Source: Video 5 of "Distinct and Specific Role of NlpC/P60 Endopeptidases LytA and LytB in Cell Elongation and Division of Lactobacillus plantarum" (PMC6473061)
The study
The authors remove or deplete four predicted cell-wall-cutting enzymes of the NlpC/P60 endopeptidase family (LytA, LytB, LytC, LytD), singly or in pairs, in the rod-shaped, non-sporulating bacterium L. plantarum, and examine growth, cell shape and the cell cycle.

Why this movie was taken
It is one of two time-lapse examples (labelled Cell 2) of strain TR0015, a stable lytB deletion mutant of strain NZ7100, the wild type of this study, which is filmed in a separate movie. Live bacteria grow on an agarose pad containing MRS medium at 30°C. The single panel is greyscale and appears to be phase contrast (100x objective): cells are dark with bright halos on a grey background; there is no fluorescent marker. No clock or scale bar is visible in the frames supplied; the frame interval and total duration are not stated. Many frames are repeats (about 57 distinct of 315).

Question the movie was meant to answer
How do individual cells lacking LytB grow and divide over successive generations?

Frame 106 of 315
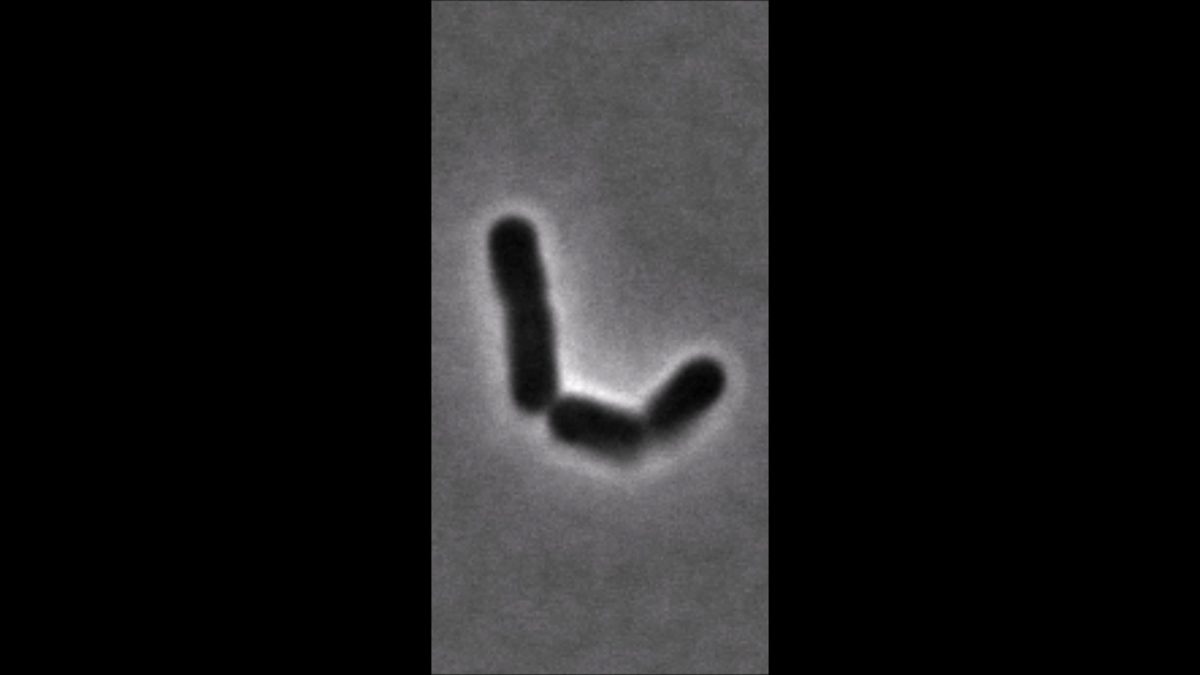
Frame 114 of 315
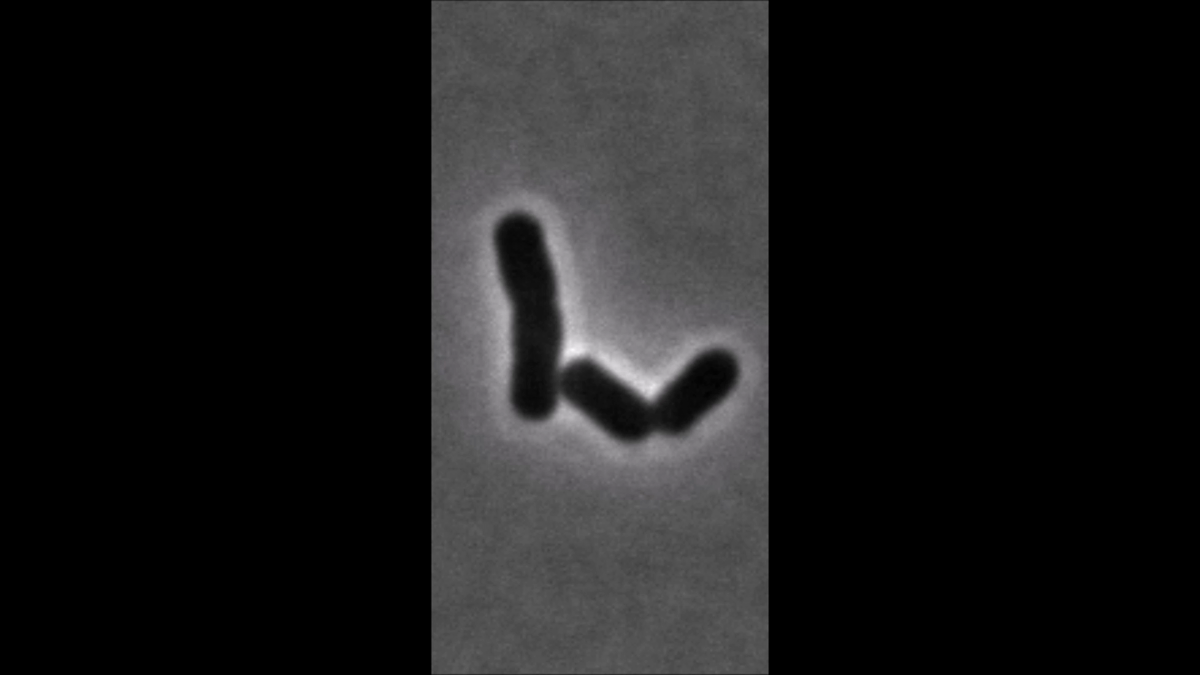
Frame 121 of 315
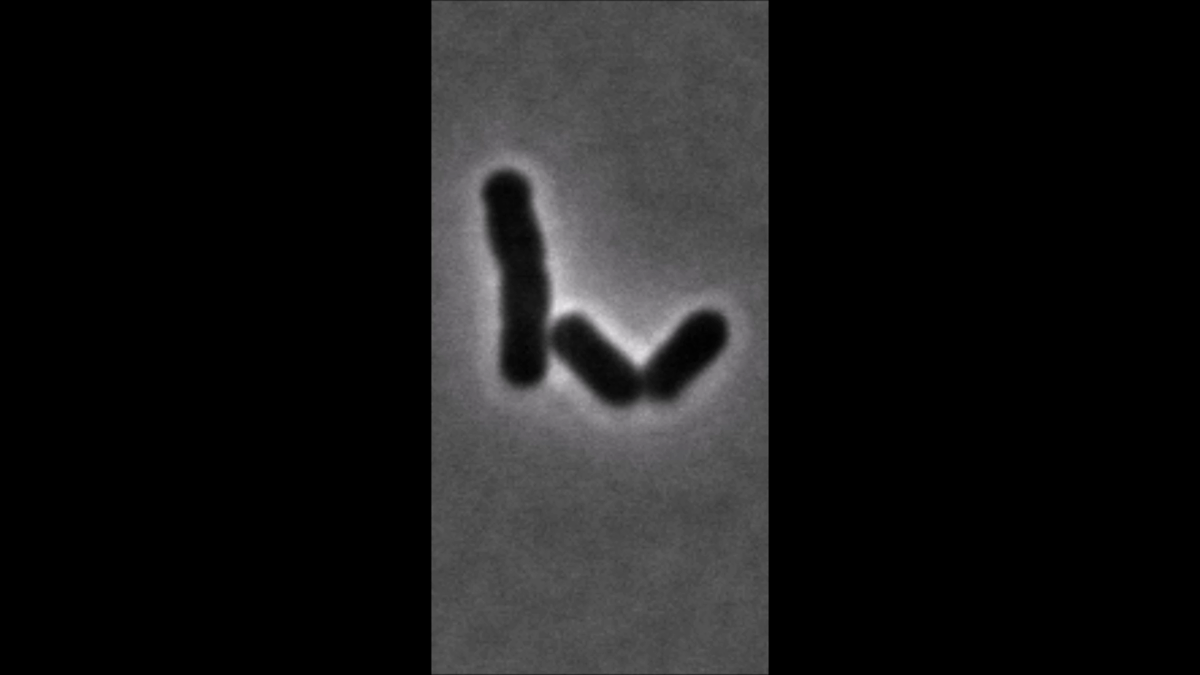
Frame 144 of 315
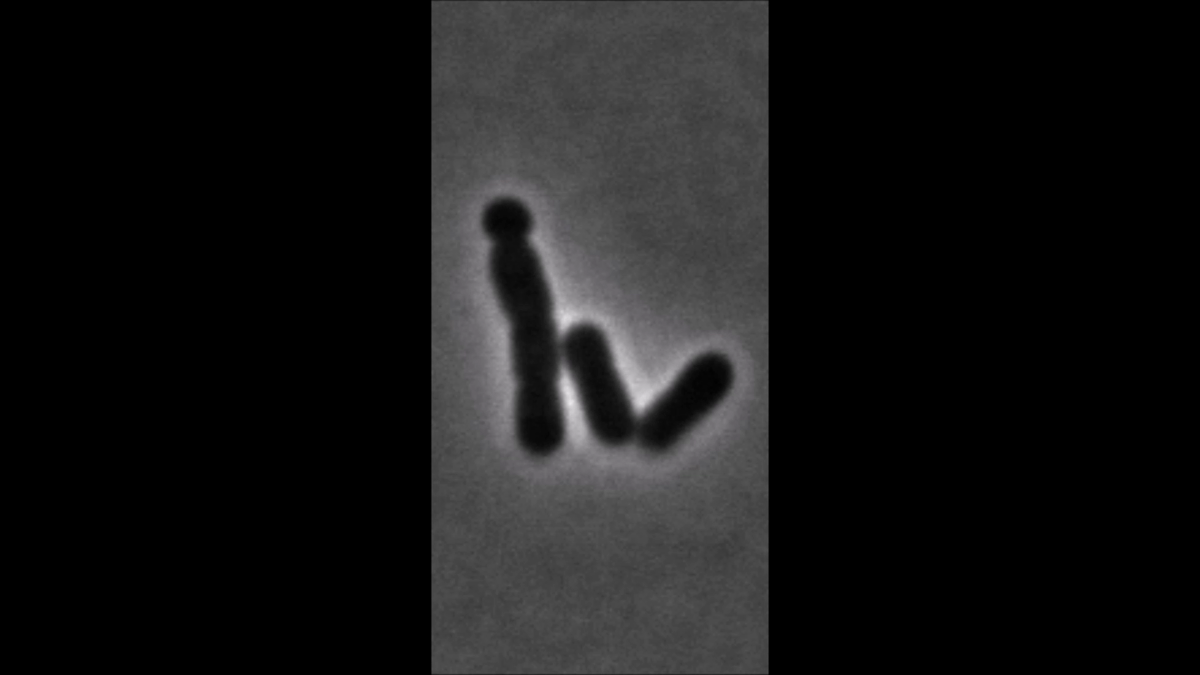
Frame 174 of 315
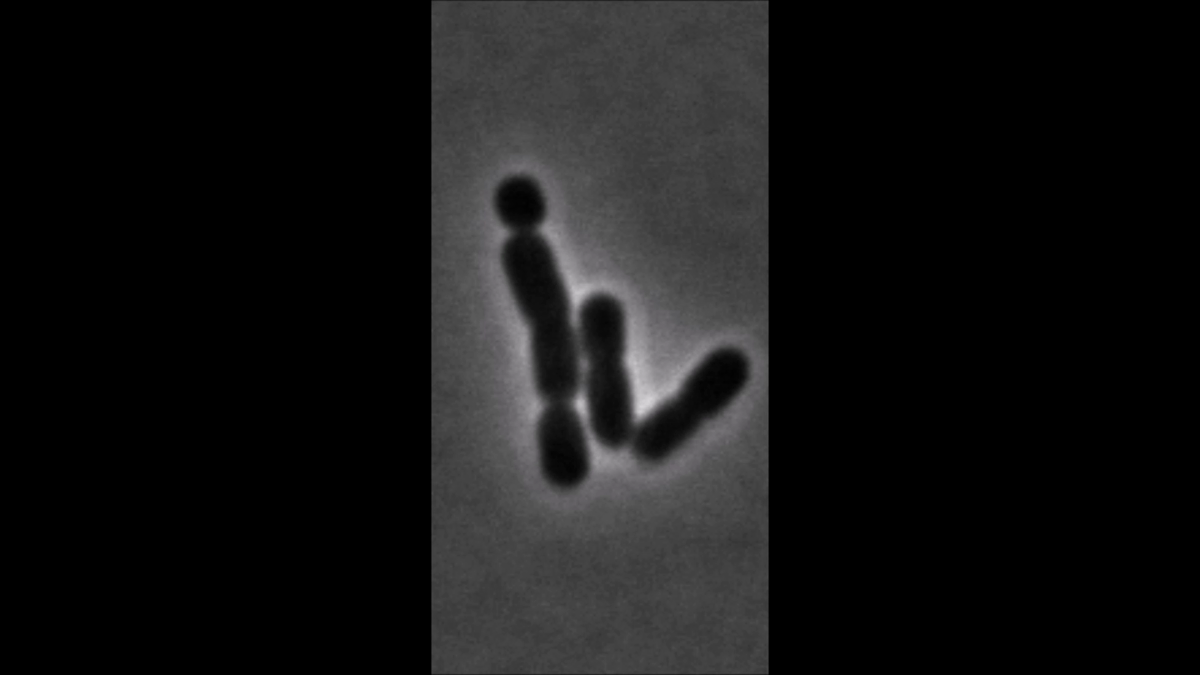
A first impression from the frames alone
The oldest visible division site stays unsplit while younger sites on both sides separate. Seen: a two-sided waist is present by about 106 and never deepens much, while deep necks form above (121-144) and below it (144-174) and a later one hinges open above it (271-309). From about 265 the cells on either side differ in growth and in phase density, with a tonal step at the waist. Inference: the septum is probably closed but its rim is not being cut, so septum completion and septum splitting have come apart at this one site. Established: in this species Acm2 does most final separation, so a lytB-specific cause is not given.

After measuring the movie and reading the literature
Oldest septum stays joined while younger ones part
In one of three filmed founder cells lacking the wall enzyme LytB, the first waist stayed shallow for about 140 minutes while three younger sites in the same chain necked deeply, and late on the part below it suddenly shrank while the part above kept growing, as if a closed but unsplit wall lay between them.

What cannot be tested comes first: phase contrast cannot show membranes or cytosolic exchange, so septum closure is inferred; and the inverted order occurs in 1 of 3 Delta-lytB founders and 0 of 1 wild-type founder, so no trait of the mutant is claimed.

In that one founder, a shallow waist forms near the middle (90 of 201 px at frame 114). It is present in every distinct image traced from 76 to 309, and from 114 on keeps 0.75-0.91 of cell width. At 5 min per image, inferred from Fig. 6B, that is about 140 min from frame 99. Meanwhile a site below necks to almost nothing in about 50 min, one above narrows to 12-15 px, and a third goes from 34 to 13 px by 309. The observation is real.

I tried to break it. The abrupt length change at 256->264 suggested that the old waist had been confused with the third neck, but that would need 51 px lost and 40 px gained in five minutes. Instead, the part below the waist shortens by 17% and darkens at constant width, while the part above goes on growing; other cells grow too. The bottom cell had shortened by 13% at 204->211. Opposite behaviour on the two sides is what a closed septum predicts, at least by 264. Against it: late tracings differ by up to 14 px, the lower part regrows 6%, the waist deepens slightly, and tilt is not excluded. Before 256 an open stalled constriction is almost as likely. Why the site does not split, and why the cells contract, is untested; a stalled partner could itself explain the later failure.

The wild-type founder narrows from 0.78 to 0.12 of its width in about 20 min. The other Delta-lytB movie shows a slow waist, about an hour, in normal order. The right founder here is also normal. LytA-depleted films cannot be scored.

The source already reports late median septum maturation with early daughter septa, and arrested small cells that lyse. The nearest known result is therefore the source itself. What remains is one lineage in time: its Fig. 6B scheme shows no waist during the two polar divisions, and its montage ends at frame 204. Counting the waist puts the lower 'asymmetrical' division at mid-half (0.51), but leaves the upper off-centre (0.34). Supp. Fig. 8 images were not opened. Verdict: a real, single, modest new case of a known defect.

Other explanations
1) Open, stalled constriction with shared cytoplasm. For: the waist depth fits, nothing before 264 excludes it. Against: one-sided shortening and growth from 264. About 0.12 for the whole movie; about 0.45 for the time before 256, when it is nearly level with a closed septum.
2) Bend or shading of one cell. For: the site is kinked and a neighbour lies close; two-sidedness is by eye only. Against: total width minimum in every distinct image and opposite fates across it. About 0.04.
3) Old waist confused with the third neck. For: lengths jump at 256->264. Against: would need -51 and +40 px in 5 min. About 0.04.
4) Tilt or focus change explaining the shortening and tone reversal. For: pale, thinner neighbours suggest some cells lift; late tracings differ by up to 14 px. Against: width unchanged, shortening lasts to 309, the bottom cell did it at another time, other cells grew, sharpness stayed in its usual range. About 0.15; it would remove the main evidence for closure.
5) Wild type also shows such sites at some rate. 0 of 1 founder; not excluded.

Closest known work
NEAREST OPENED: PMC6473061, the source. Same strain and film; delayed median septum with early daughter septa already shown in static cells. Left as new: one lineage followed in time in which the oldest waist outlasts three younger sites, and a contraction confined to one side of it.
PMC3869158 (opened): shocked E. coli can leak protein yet stay phase dark; about 12% wall expansion quoted for ~1 atm. Not spontaneous, not septum-bounded, another species.
Abstracts only, not opened: PMC3482227 (OatA, L. plantarum, elongation and septation uncoupled; the source calls LytB loss reminiscent of it); PMC3533731 (L. plantarum hydrolase knockouts); PMC3281093 (L. rhamnosus Msp1 mutant, long chains); PMC12607732 (S. aureus stress and scission model).
Searches 38-40 found nothing closer on split-order inversion; this is a limited open-access search.

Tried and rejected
Rejected: identity swap at 256-264; scale, background or focus jump at 264; tone step as new at ~265 (an opposite difference exists from 114). Came out against a wider claim: order inversion as a general Delta-lytB trait (1 of 3 founders); upper and third sites central in their compartments (0.34, 0.61). Withdrawn from my first version: that two-sided narrowing was measured (it was total width; two sides by eye). Not possible: membrane dye, exchange across the waist, wild-type rate.

